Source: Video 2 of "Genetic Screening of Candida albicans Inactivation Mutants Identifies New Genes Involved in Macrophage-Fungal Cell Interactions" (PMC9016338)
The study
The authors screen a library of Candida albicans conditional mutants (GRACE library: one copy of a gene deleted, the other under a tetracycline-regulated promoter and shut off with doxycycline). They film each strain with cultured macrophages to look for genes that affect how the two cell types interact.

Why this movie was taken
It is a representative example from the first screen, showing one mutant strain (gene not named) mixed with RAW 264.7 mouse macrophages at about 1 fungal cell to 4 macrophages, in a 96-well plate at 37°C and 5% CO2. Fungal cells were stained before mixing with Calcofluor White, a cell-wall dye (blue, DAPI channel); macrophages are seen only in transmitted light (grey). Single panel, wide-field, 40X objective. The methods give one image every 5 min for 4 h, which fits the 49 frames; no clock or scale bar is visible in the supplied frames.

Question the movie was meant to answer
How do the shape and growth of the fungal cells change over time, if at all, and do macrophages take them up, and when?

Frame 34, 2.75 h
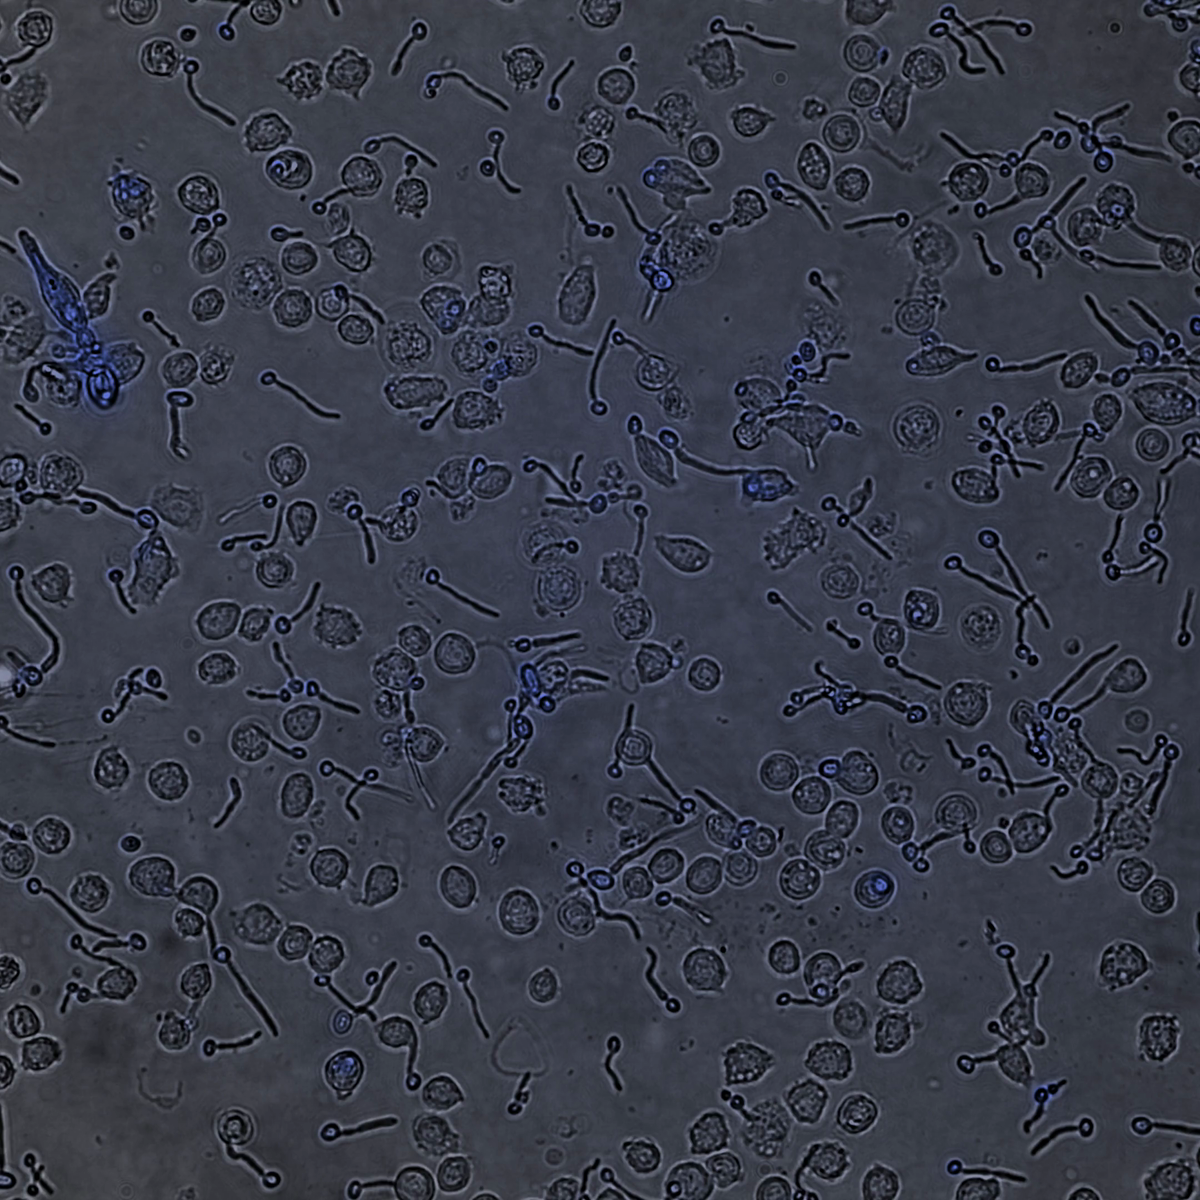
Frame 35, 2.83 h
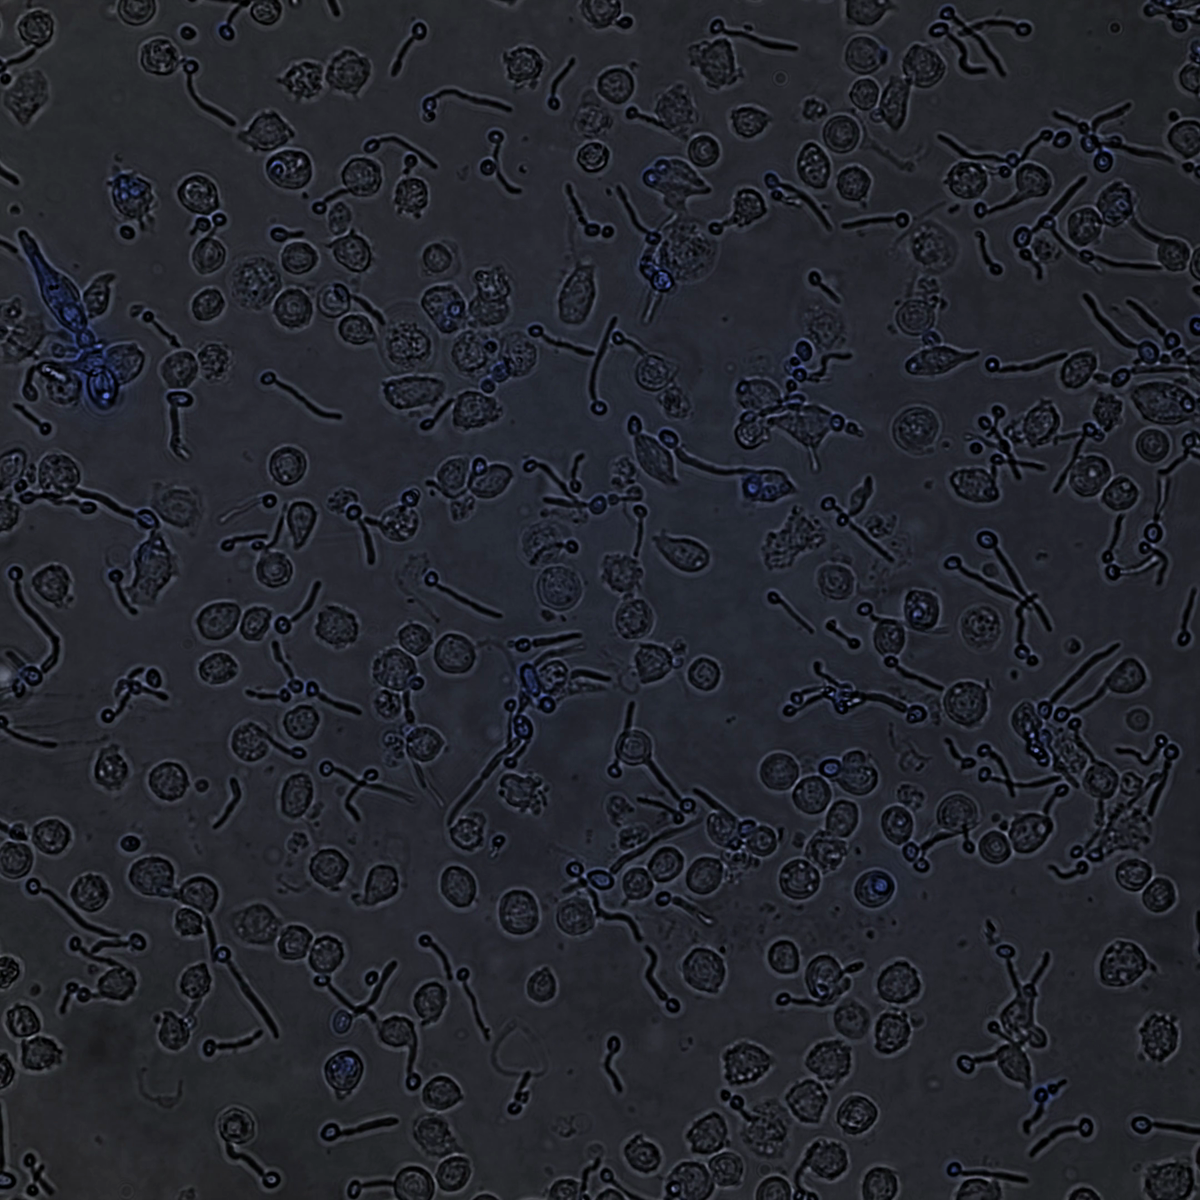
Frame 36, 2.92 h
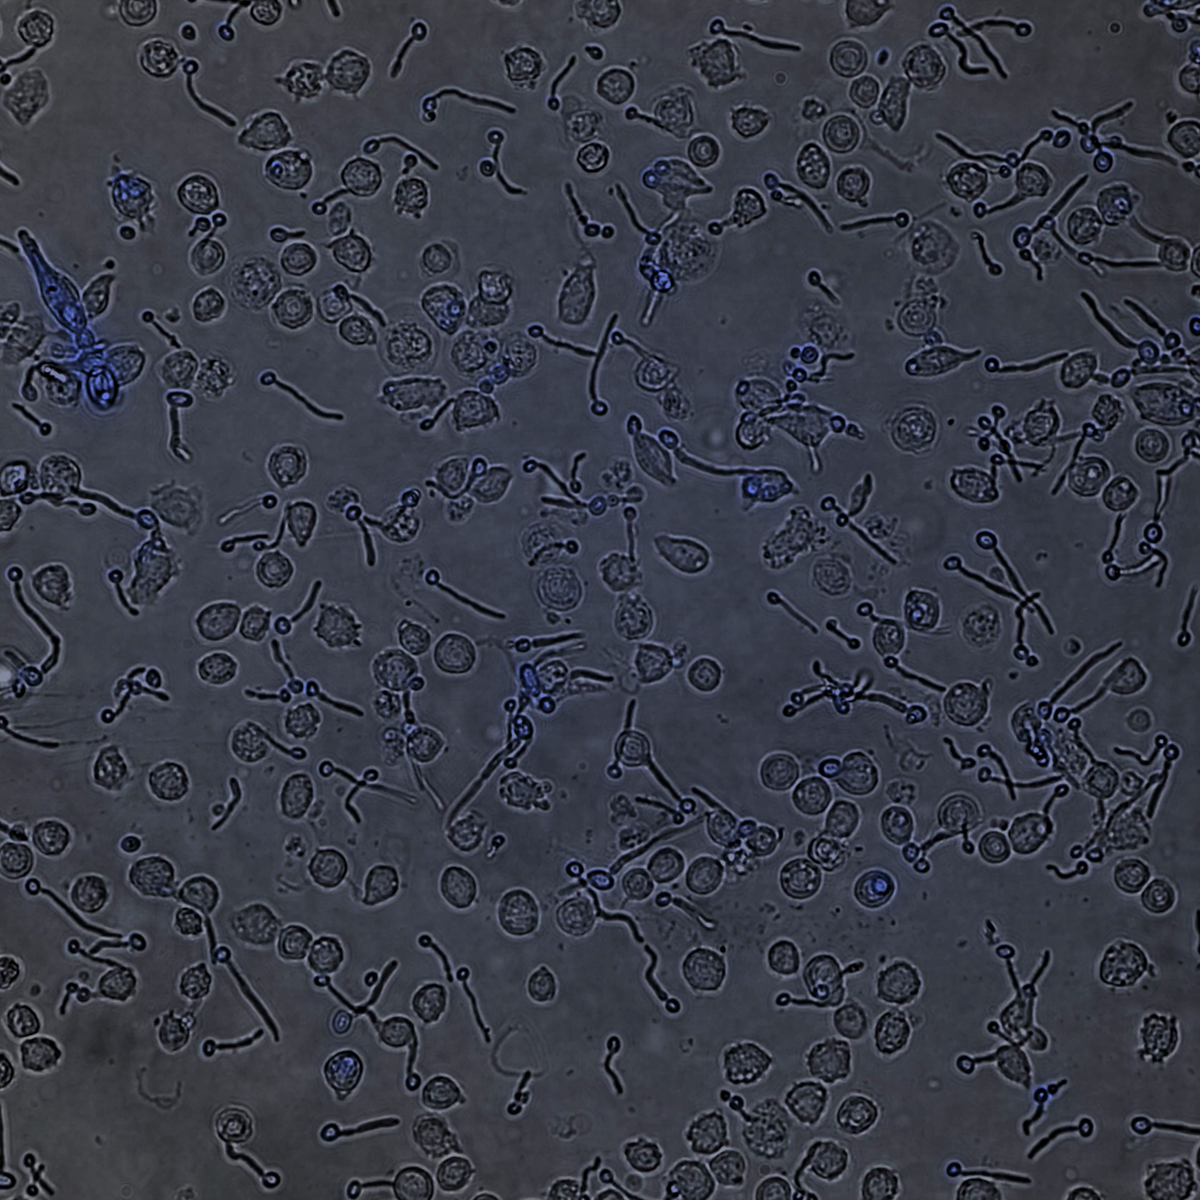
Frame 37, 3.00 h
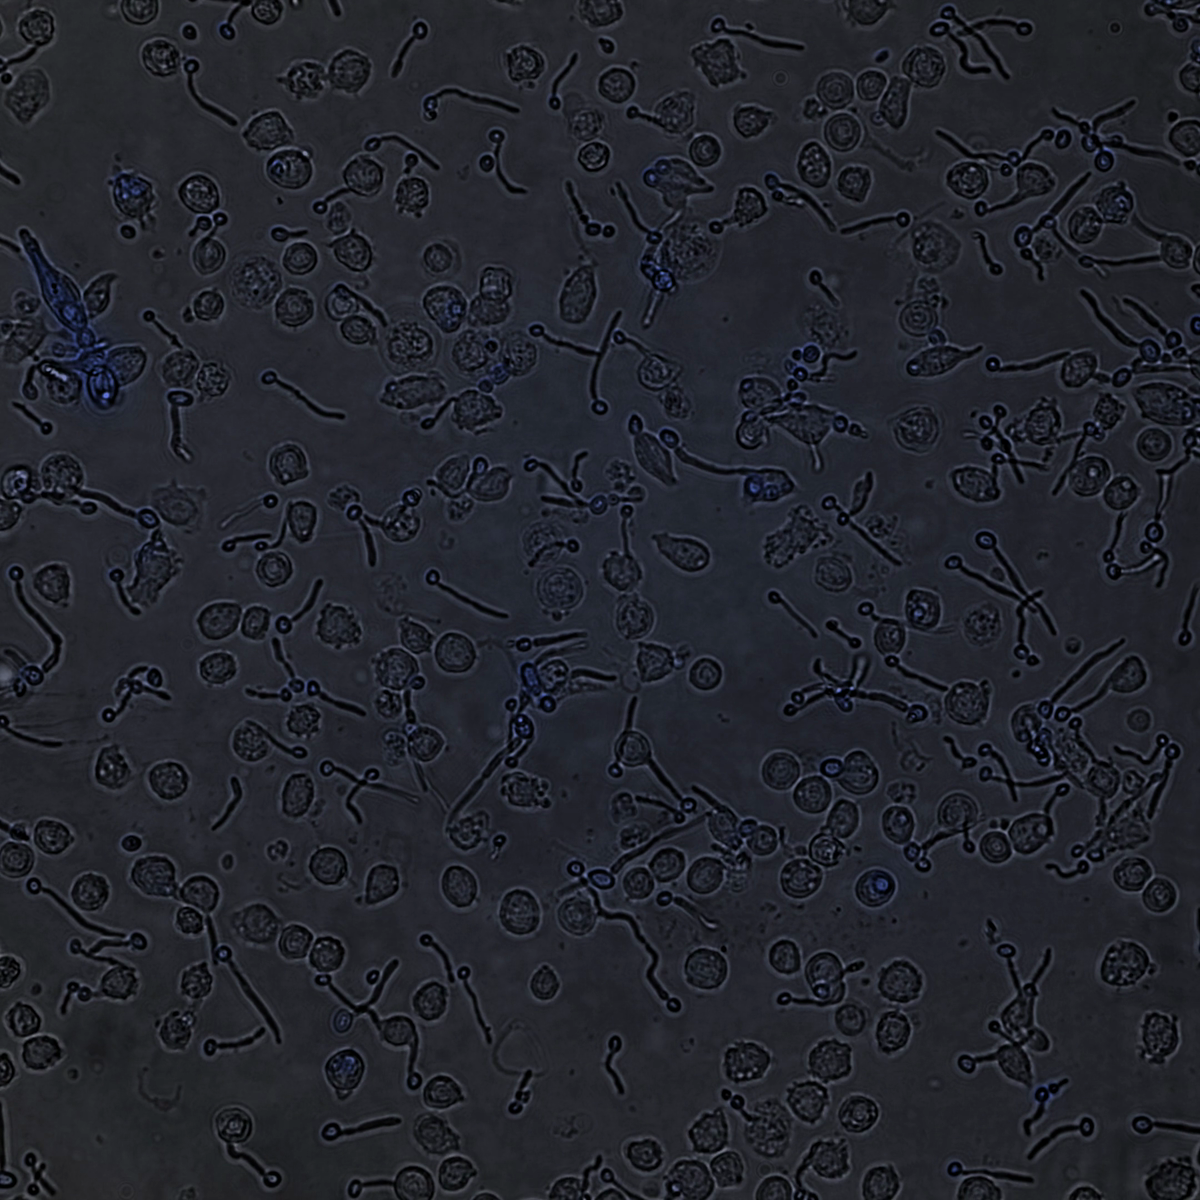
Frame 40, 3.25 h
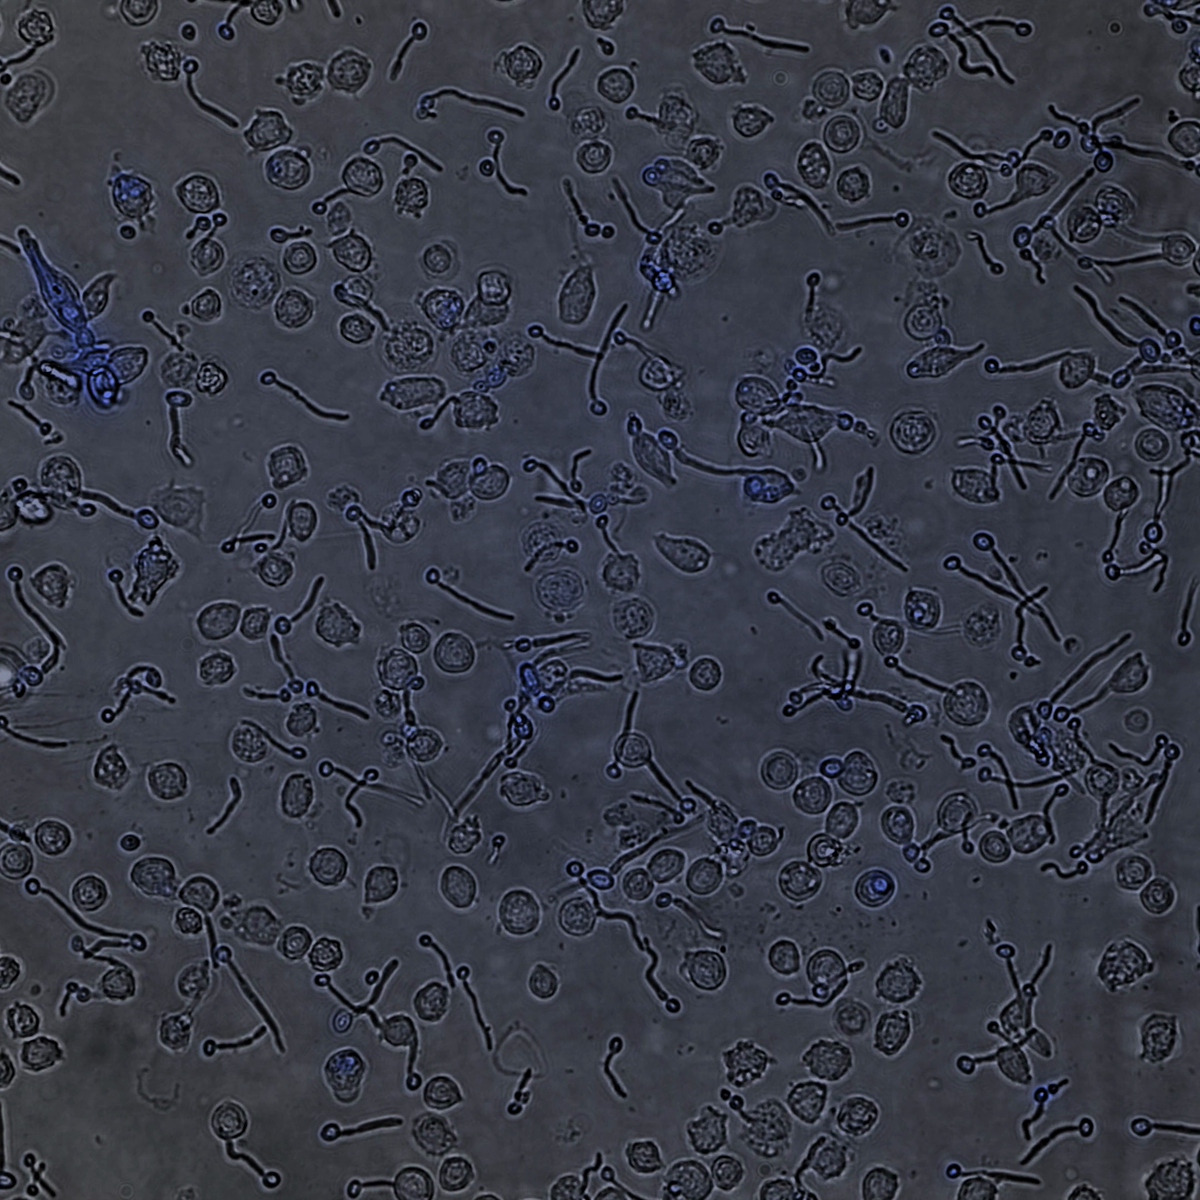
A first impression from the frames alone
A smooth, leaf-shaped extension grows out of a macrophage pair and may be a membrane-sheathed hypha. Seen: a germ tube meets the upper macrophage by about 1.33-1.42 h and that cell deforms around it by 2.17 h. At about 2.67-2.75 h a small rounded lobe appears on the far side. By 3.42-4.00 h it has become a pale, blunt, elongated leaf with straight lines inside, much wider than free hyphae. The notes do not describe it. Inference: a growing tip may be pushing macrophage membrane into a tent without breaking it, so this may be an intermediate between enclosure and escape. If so, the membrane supply can keep up with tip growth for over an hour. A pseudopod or a tilted, defocused hypha could look similar.

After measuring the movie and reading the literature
Fungal thread probably stretches a macrophage into a tent
One leaf-shaped extension lengthens steadily out of a macrophage pair at the speed of nearby free fungal threads, and is probably macrophage surface pushed out by a thread tip, an effect the source paper already describes in words; no thread could be seen inside this leaf.

The test that would settle this could not be run: nothing in the movie marks macrophage membrane or new hyphal wall, and no hypha is resolved inside the leaf. What follows rests on one leaf in this movie and one similar cell in another.

The leaf is real. A nub appears at frames 32-33, rounds into a lobe, and lengthens through frame 49. Its front advances 2.32 px per frame (R2 0.996) and never retracts. Eight usable free-hypha tracks span 0.50-2.90; the leaf is faster than 5 of 8. Its body is about 20-22 px wide, against 10-12 px for free hyphae in focus. I first read 24-26 px, but that measure probably caught a neighbouring cell's halo. In frame 45, a focus jump in which tilted hyphae sharpen, the body is still about 21.5 px wide, against 13-15 px for blurred free hyphae. So a single bare hypha is less likely, though not excluded: the tip is barely wider than a blurred hypha. The pale look and most internal lines are focus fringes.

What drives it is inferred. A germ tube from above reaches the upper macrophage at about frames 20-22, later than first stated. It had grown 3.03 px per frame, and the leaf's first tip lies where about 3.1 px per frame would have carried it; the leaf axis passes 5.4 px from its entry point. Against this, the match was made after the fact, the leaf then grows more slowly than the tube had, frame 45 shows no core, and another yeast on the same cell could be the source. I put a hypha-driven tent at about 65%, ahead of a tilted bare hypha (15%), a pseudopod (10%) and a bleb (5%). The only pseudopod comparison is one fungus-free cell, with a poor track. Intact membrane, its supply and any force are untested.

Of 4 other movies opened, 1 has a clear similar case: in Video 13 a macrophage becomes a spire around a dark core at 2.76 px per frame, stalling in the last frames tracked. Video 7 is consistent only; Video 3 could not be scored, and Video 1 was seen at two frames.

The source paper already reports like-WT fungi after 3 h 'either breaking out or dramatically stretching the macrophage membrane'. Bain 2012 describes the same stretching followed by retraction, Westman 2018 phagosome distension, and Yang 2020 a membrane supply by lysosome fusion. Figure 1, which shows this screen, plots uptake only. What remains is one elongation curve: a measured example of a reported effect.

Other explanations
1. Bare tilted or defocused hypha, about 15%. For: pale fringed look like tilted hyphae nearby, and near-hyphal width at the tip. Against: the body stays about 21.5 px wide in frame 45, about 1.5 times a free hypha blurred in the same frame and about twice one in focus. 2. Self-driven pseudopod, about 10%. For: smooth, broad, rounded start, quick first appearance, no core seen. Against: linear advance for 16 intervals (80 min) without retraction. The only comparison is 1 fungus-free tapered cell (slope 0.47, R2 0.48); its track rises at frames 47-49 while the images show it ruffling and rounding, so that track is unreliable there. 3. Bleb or dying cell, about 5%. Against: sustained, directed growth with a narrowing tip. The remaining 5% is unassigned. Within the best explanation the driving hypha is not settled: the side yeast at (1033,990) lines up with the straight right edge of the upper macrophage and could be the source.

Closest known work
Nearest: the source paper PMC9016338 (opened at passages): same assay and strain class, states the stretching in words, without kinetics. PMC3430864 (opened; Bain 2012): J774.1 macrophages, a partly engulfed hypha causes 'extensive stretching of the host cell', then the membrane retracts without lysis; here no retraction is seen within the movie. PMC6134096 (opened at passages; Westman 2018): growing hyphae distend and rupture the phagosome membrane; phagosome rather than cell outline. PMC7713255 (opened; Yang 2020): lysosome fusion supplies membrane as the phagosome expands, a known answer to the membrane-supply idea, not tested here. PMC5897098 (abstract only; passage search gave no match): tubular frustrated phagosomes. PMC3305454 (opened at passages): hyphal length and engulfment rate. Left as new: only one elongation curve for one cell, plus one similar case in Video 13.

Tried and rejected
Drift: under 2 px. Brightness flicker: handled by local normalisation. Calcofluor as a test of a hypha inside: uninformative. First free-hypha tracker failed on several axes and was replaced. Halo width metric of a check: overestimated the leaf body, probably by catching the neighbour's halo, and failed on one reference; replaced by the profiles of a check. The bare tube beside the leaf as its content: rejected, since it leaves at another angle. Pure defocus of one bare hypha: made less likely by frame 45, not excluded.

